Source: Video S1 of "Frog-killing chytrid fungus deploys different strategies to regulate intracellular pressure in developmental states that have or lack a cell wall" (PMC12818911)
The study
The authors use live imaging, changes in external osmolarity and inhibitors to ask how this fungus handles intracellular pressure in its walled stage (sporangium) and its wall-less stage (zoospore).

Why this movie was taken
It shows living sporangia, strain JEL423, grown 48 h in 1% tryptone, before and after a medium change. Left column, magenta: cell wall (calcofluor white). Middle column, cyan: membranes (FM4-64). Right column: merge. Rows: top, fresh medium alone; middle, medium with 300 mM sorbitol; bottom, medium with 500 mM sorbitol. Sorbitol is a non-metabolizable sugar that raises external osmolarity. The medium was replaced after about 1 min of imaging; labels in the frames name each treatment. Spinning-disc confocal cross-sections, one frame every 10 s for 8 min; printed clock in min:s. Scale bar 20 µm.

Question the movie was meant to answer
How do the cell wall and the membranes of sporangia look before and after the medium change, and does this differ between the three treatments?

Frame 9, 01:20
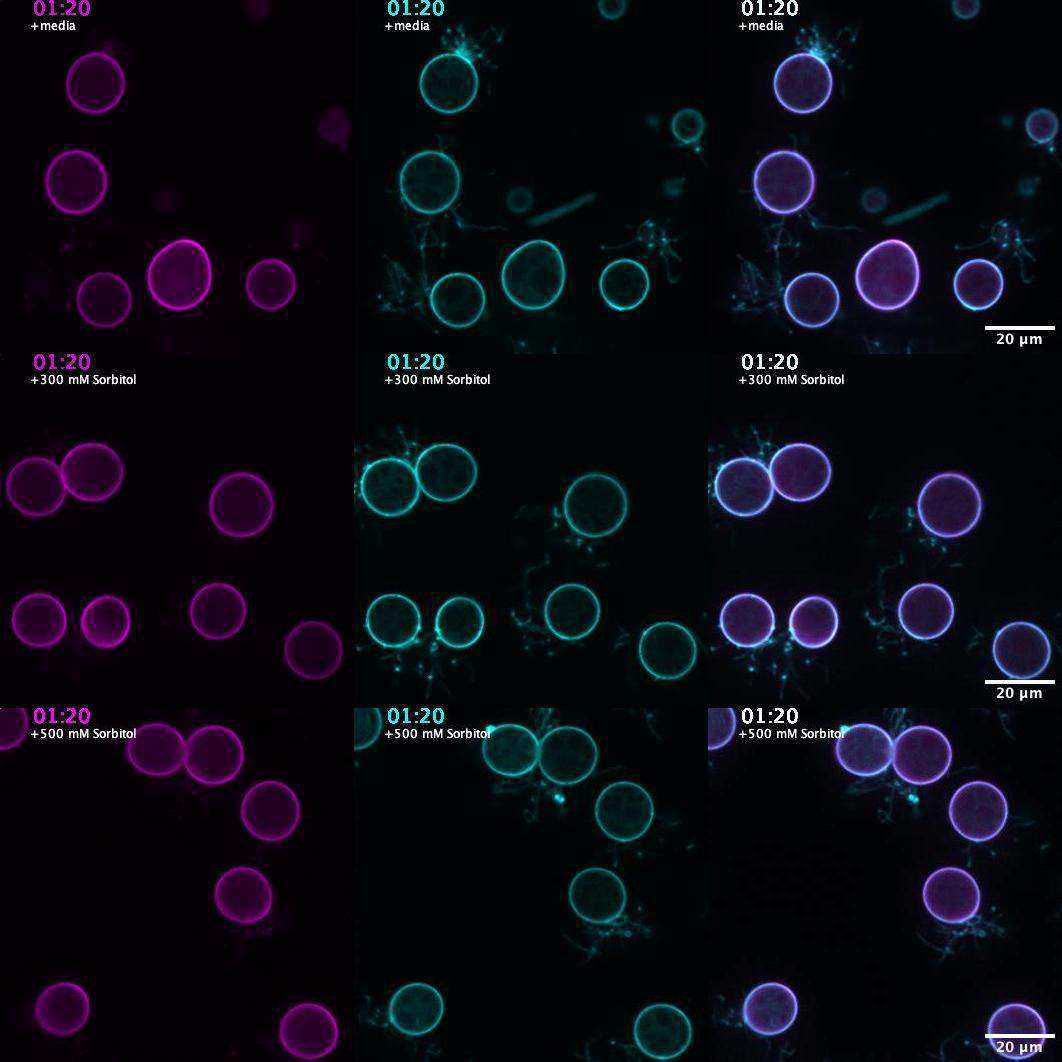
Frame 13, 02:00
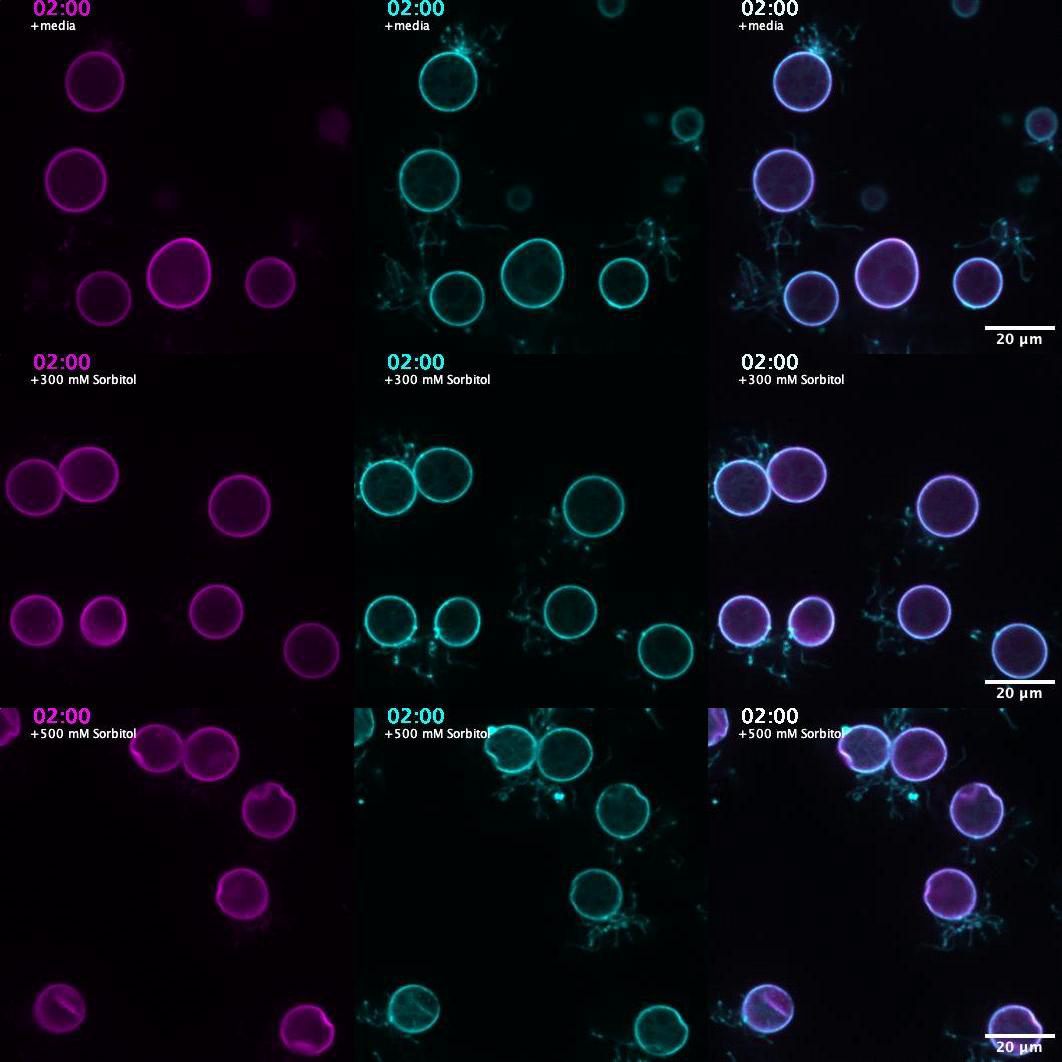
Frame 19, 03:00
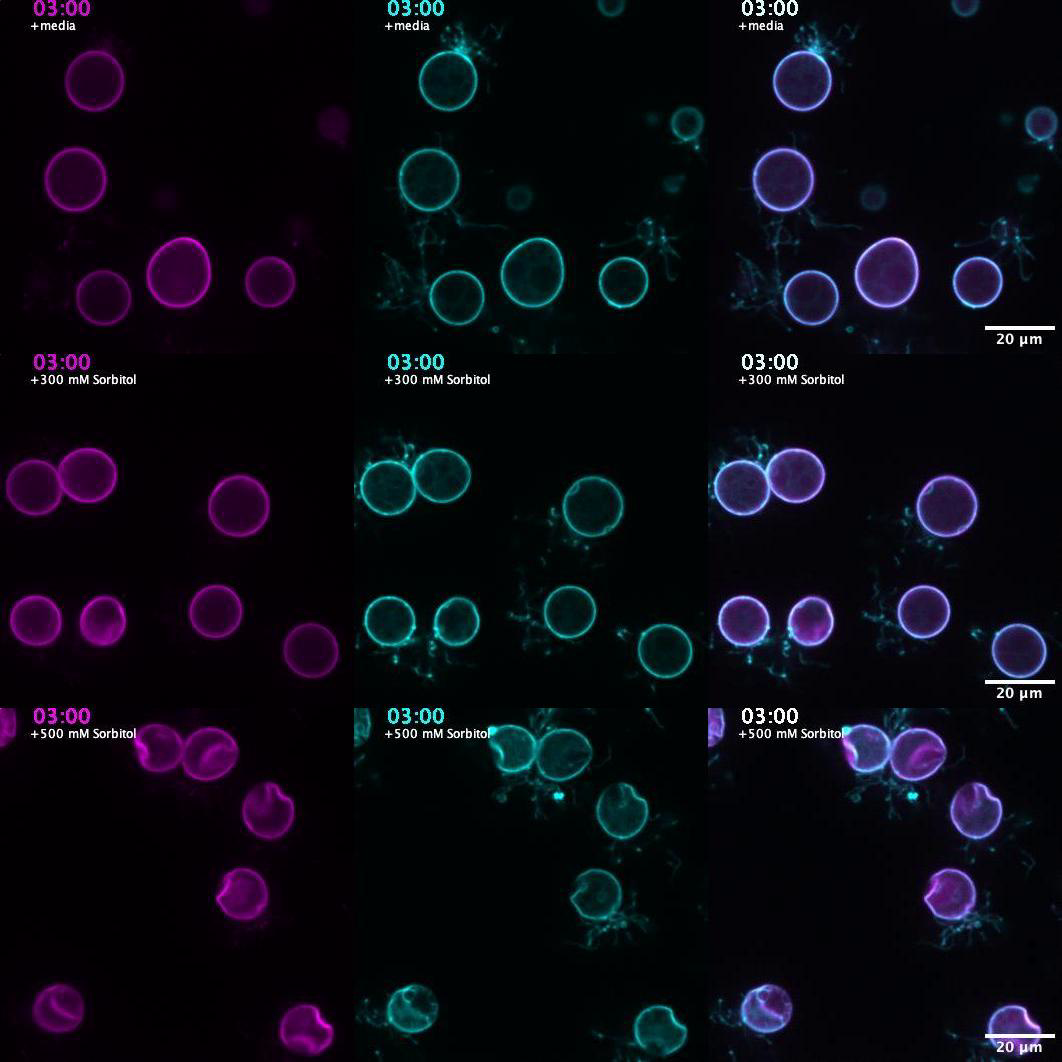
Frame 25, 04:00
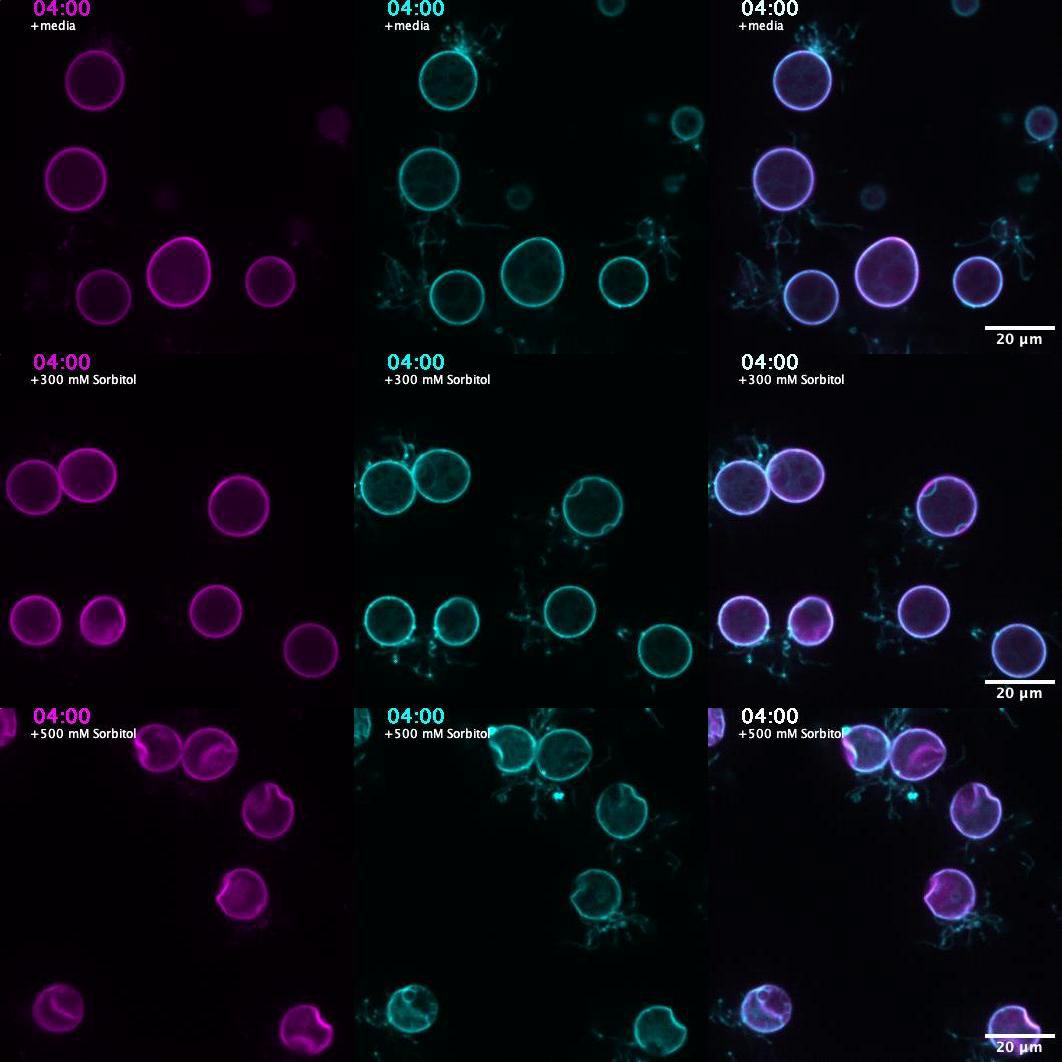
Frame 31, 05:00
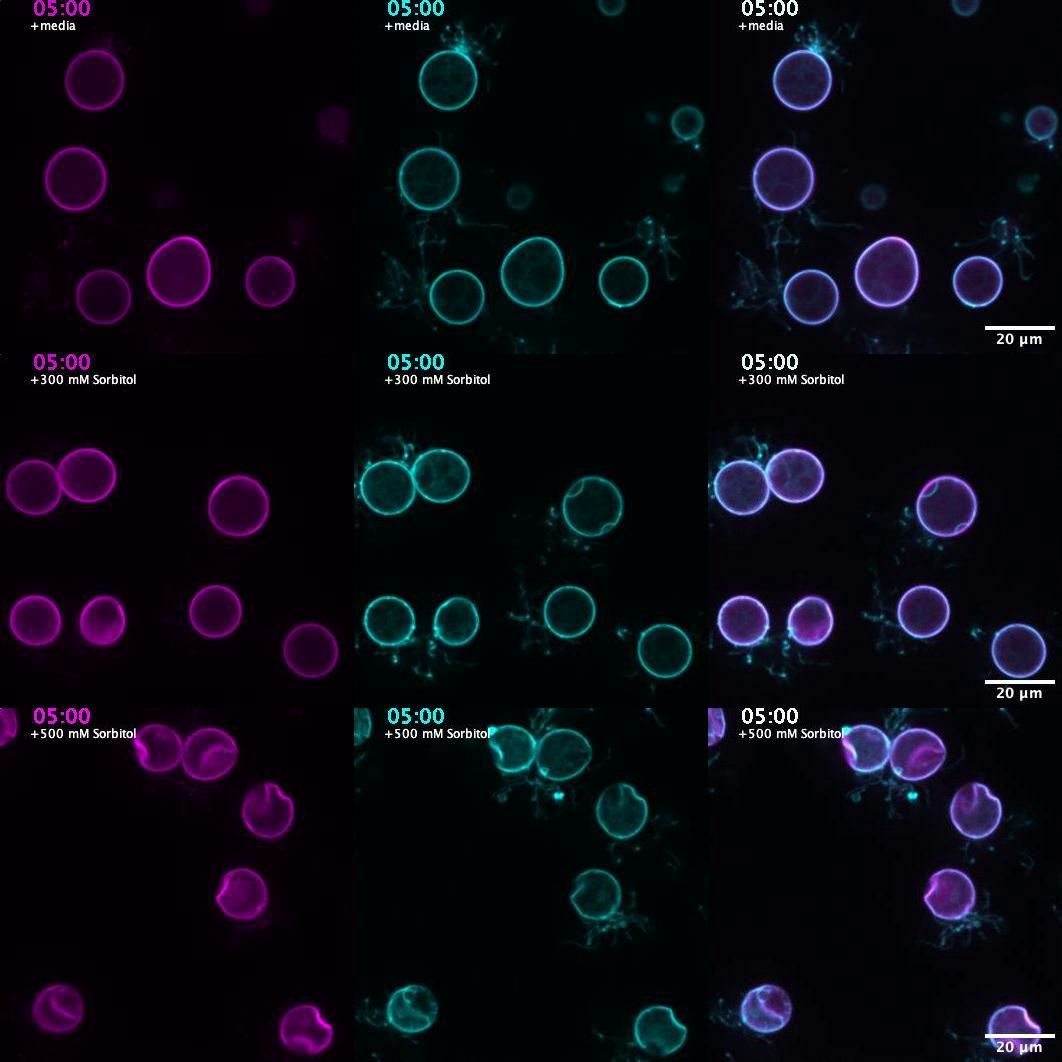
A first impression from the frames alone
Failure mode differs with dose: membrane peels from a round wall in one cell at 300 mM, but wall and membrane buckle together at 500 mM. Seen: at 500 mM the calcofluor walls shrink, then dent from about 01:50 and fold, with FM4-64 largely following. At 300 mM one cell's membrane leaves a wall that stays round. Established: a small osmolyte that passes freely through a wall should fill any gap and allow plasmolysis, while joint collapse is expected when the osmolyte is excluded or the membrane is held tightly to the wall. Inference: the larger dose should favour separation at least as much, so its near absence suggests a rate effect. Fast water loss may pull the wall in before sorbitol can enter or adhesion can yield, whereas slow loss allows peeling. The wall would then be compliant and either tightly attached or a kinetic barrier to sorbitol.

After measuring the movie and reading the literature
Fungus walls crumple and membranes peel when dehydrated
When the walled stage of a frog-killing fungus loses water, its wall shrinks and can crumple with the membrane mostly still attached, and small patches of membrane may also peel away, but the idea that a low sugar dose causes peeling while a high dose causes crumpling is contradicted by the authors' own counts and their second movie.

The needed tests are missing: no slow ramp, tracer, pressure reading or membrane-stained z-stack exists here, so neither a rate effect nor its alternative can be proved.

Walled sporangia of this chytrid are inflated by internal pressure. The first reader saw membrane peeling from a round wall at 300 mM sorbitol and joint buckling of wall and membrane at 500 mM, and proposed that faster water loss switches the failure mode.

The shapes are real. At 500 mM, 6 of 6 sporangia shrink round and then fold between 01:50 and 02:10, the membrane mostly following. At 300 mM, 7 of 7 walls stay round, with minima of 81.8-86.8% of starting area; 5 of 5 controls do not shrink. One of the seven opens two pockets where the membrane leaves the wall.

The dose contrast is not supported. At 500 mM, 1 of 6 cells in this field also separates clearly by the authors' criterion and another probably does. Across replicates they score 6.8% of cells at 300 mM and 25.2% at 500 mM, so separation rises with dose. In Video S2, 6 of 6 cells at 300 mM are folded by eye at five minutes, 5 of 6 by a texture measure. One figure shows folding and delamination in the same cell.

Amount of shrinkage is my preferred account, at about 60%. In the long-term assay, where 300 mM cells fold, mean area is 82.3%; in the short-term assay, where they look round, it is 91%. Evidence against is equally plain: six of seven round 300 mM cells reach areas within the last-round range of the 500 mM cells, so area is not a sharp predictor. Shrinkage was about twice as fast at 500 mM, and the two assays deliver sorbitol and stain differently. Loss of wall tension and shell buckling are inferences.

I first read peeling as a later step. That holds for the 500 mM ring, and the 300 mM pockets begin with about three quarters of area loss done, but the probable 500 mM hole follows its fold by only 20-30 s. Order is therefore not established, and the ring may be a vesicle.

The source paper arrows these very pockets, plots delamination by dose and pictures folds without comment. Pocket-like peeling and joint collapse are both known in plants. What is left is a timing description of six cells in one field, so interest is low.

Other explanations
1. Rate effect (first reader): about 15%. For: area loss is about twice as fast at 500 mM (5.7 vs 2.8% per 10 s, 01:20-01:50), and 300 mM cells stay round at areas where 500 mM cells soon buckle. Against: delamination is commoner at 500 mM in blinded counts. Needed test, a slow ramp to 500 mM, is not in the paper; rate in S2 is unknown because sorbitol was added rather than medium replaced.
2. Wall excludes sorbitol: about 5-10%. For: wall and membrane collapse together. Against: pockets open behind a round wall in 1 cell at 300 mM; exclusion is described for large molecules such as PEG above 20 kDa. A tracer test is missing.
3. Tight membrane-wall adhesion or a very compliant wall: compatible with the best explanation, untested, about 10% as sole cause.
4. Staining or assay differences explain S2 folding at 300 mM (Evans Blue counterstain, widefield, added sorbitol): possible, cannot be excluded; it would weaken my comparison but not the delamination counts.
5. The 500 mM ring is an internal vesicle, not peeled membrane: about 35% for that one structure; it is closed and local FM4-64 doubles. The authors' rule counts 'plasma membrane circles adjacent to the cell periphery'.

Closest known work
PMC12818911 (opened): the source and nearest result; same cells, delamination counted by dose, folds pictured; left over are onset times and the round-then-buckle sequence in 6 of 6 cells. PMC12132441 (preprint; passages opened): same counts, and says a single section likely underestimates the effect. PMC4844282 (passages opened): plant plasmolysis with concave pockets, and joint wall-membrane collapse (cytorrhysis) with large osmotica; differs in organism and osmolyte. PMC10274794 (passages opened): yeast turgor from the isotonic point; the passages read do not report failure mode. PMC7582304 and PMC12874633 (abstracts only): freezing cytorrhysis with elastic plant walls; buckling of hollow microgels.

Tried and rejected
Against my reading: (a) 300 mM minima overlap the 500 mM last-round range, so no sharp area threshold; (b) the probable hole at 500 mM appears 20-30 s after the fold, so peeling is not always late, and I withdraw the claim of a fixed order; (c) an interior-texture measure of folds in S2 rises beyond the largest control change (+0.12) in 5 of 6 cells at 300 mM and only 3 of 4 at 500 mM, the remaining cells being folded by eye only; the same measure rises with staining in controls by 120 min, so only the 5 min point was used; silhouette solidity misses folds altogether. Also rejected: calcofluor brightening at the pocket (1.5x) as new wall, since another cell brightens similarly without separation there. The first contour run returned nothing. Ten searches found no direct fungal match among titles and abstracts, which is not proof of absence.

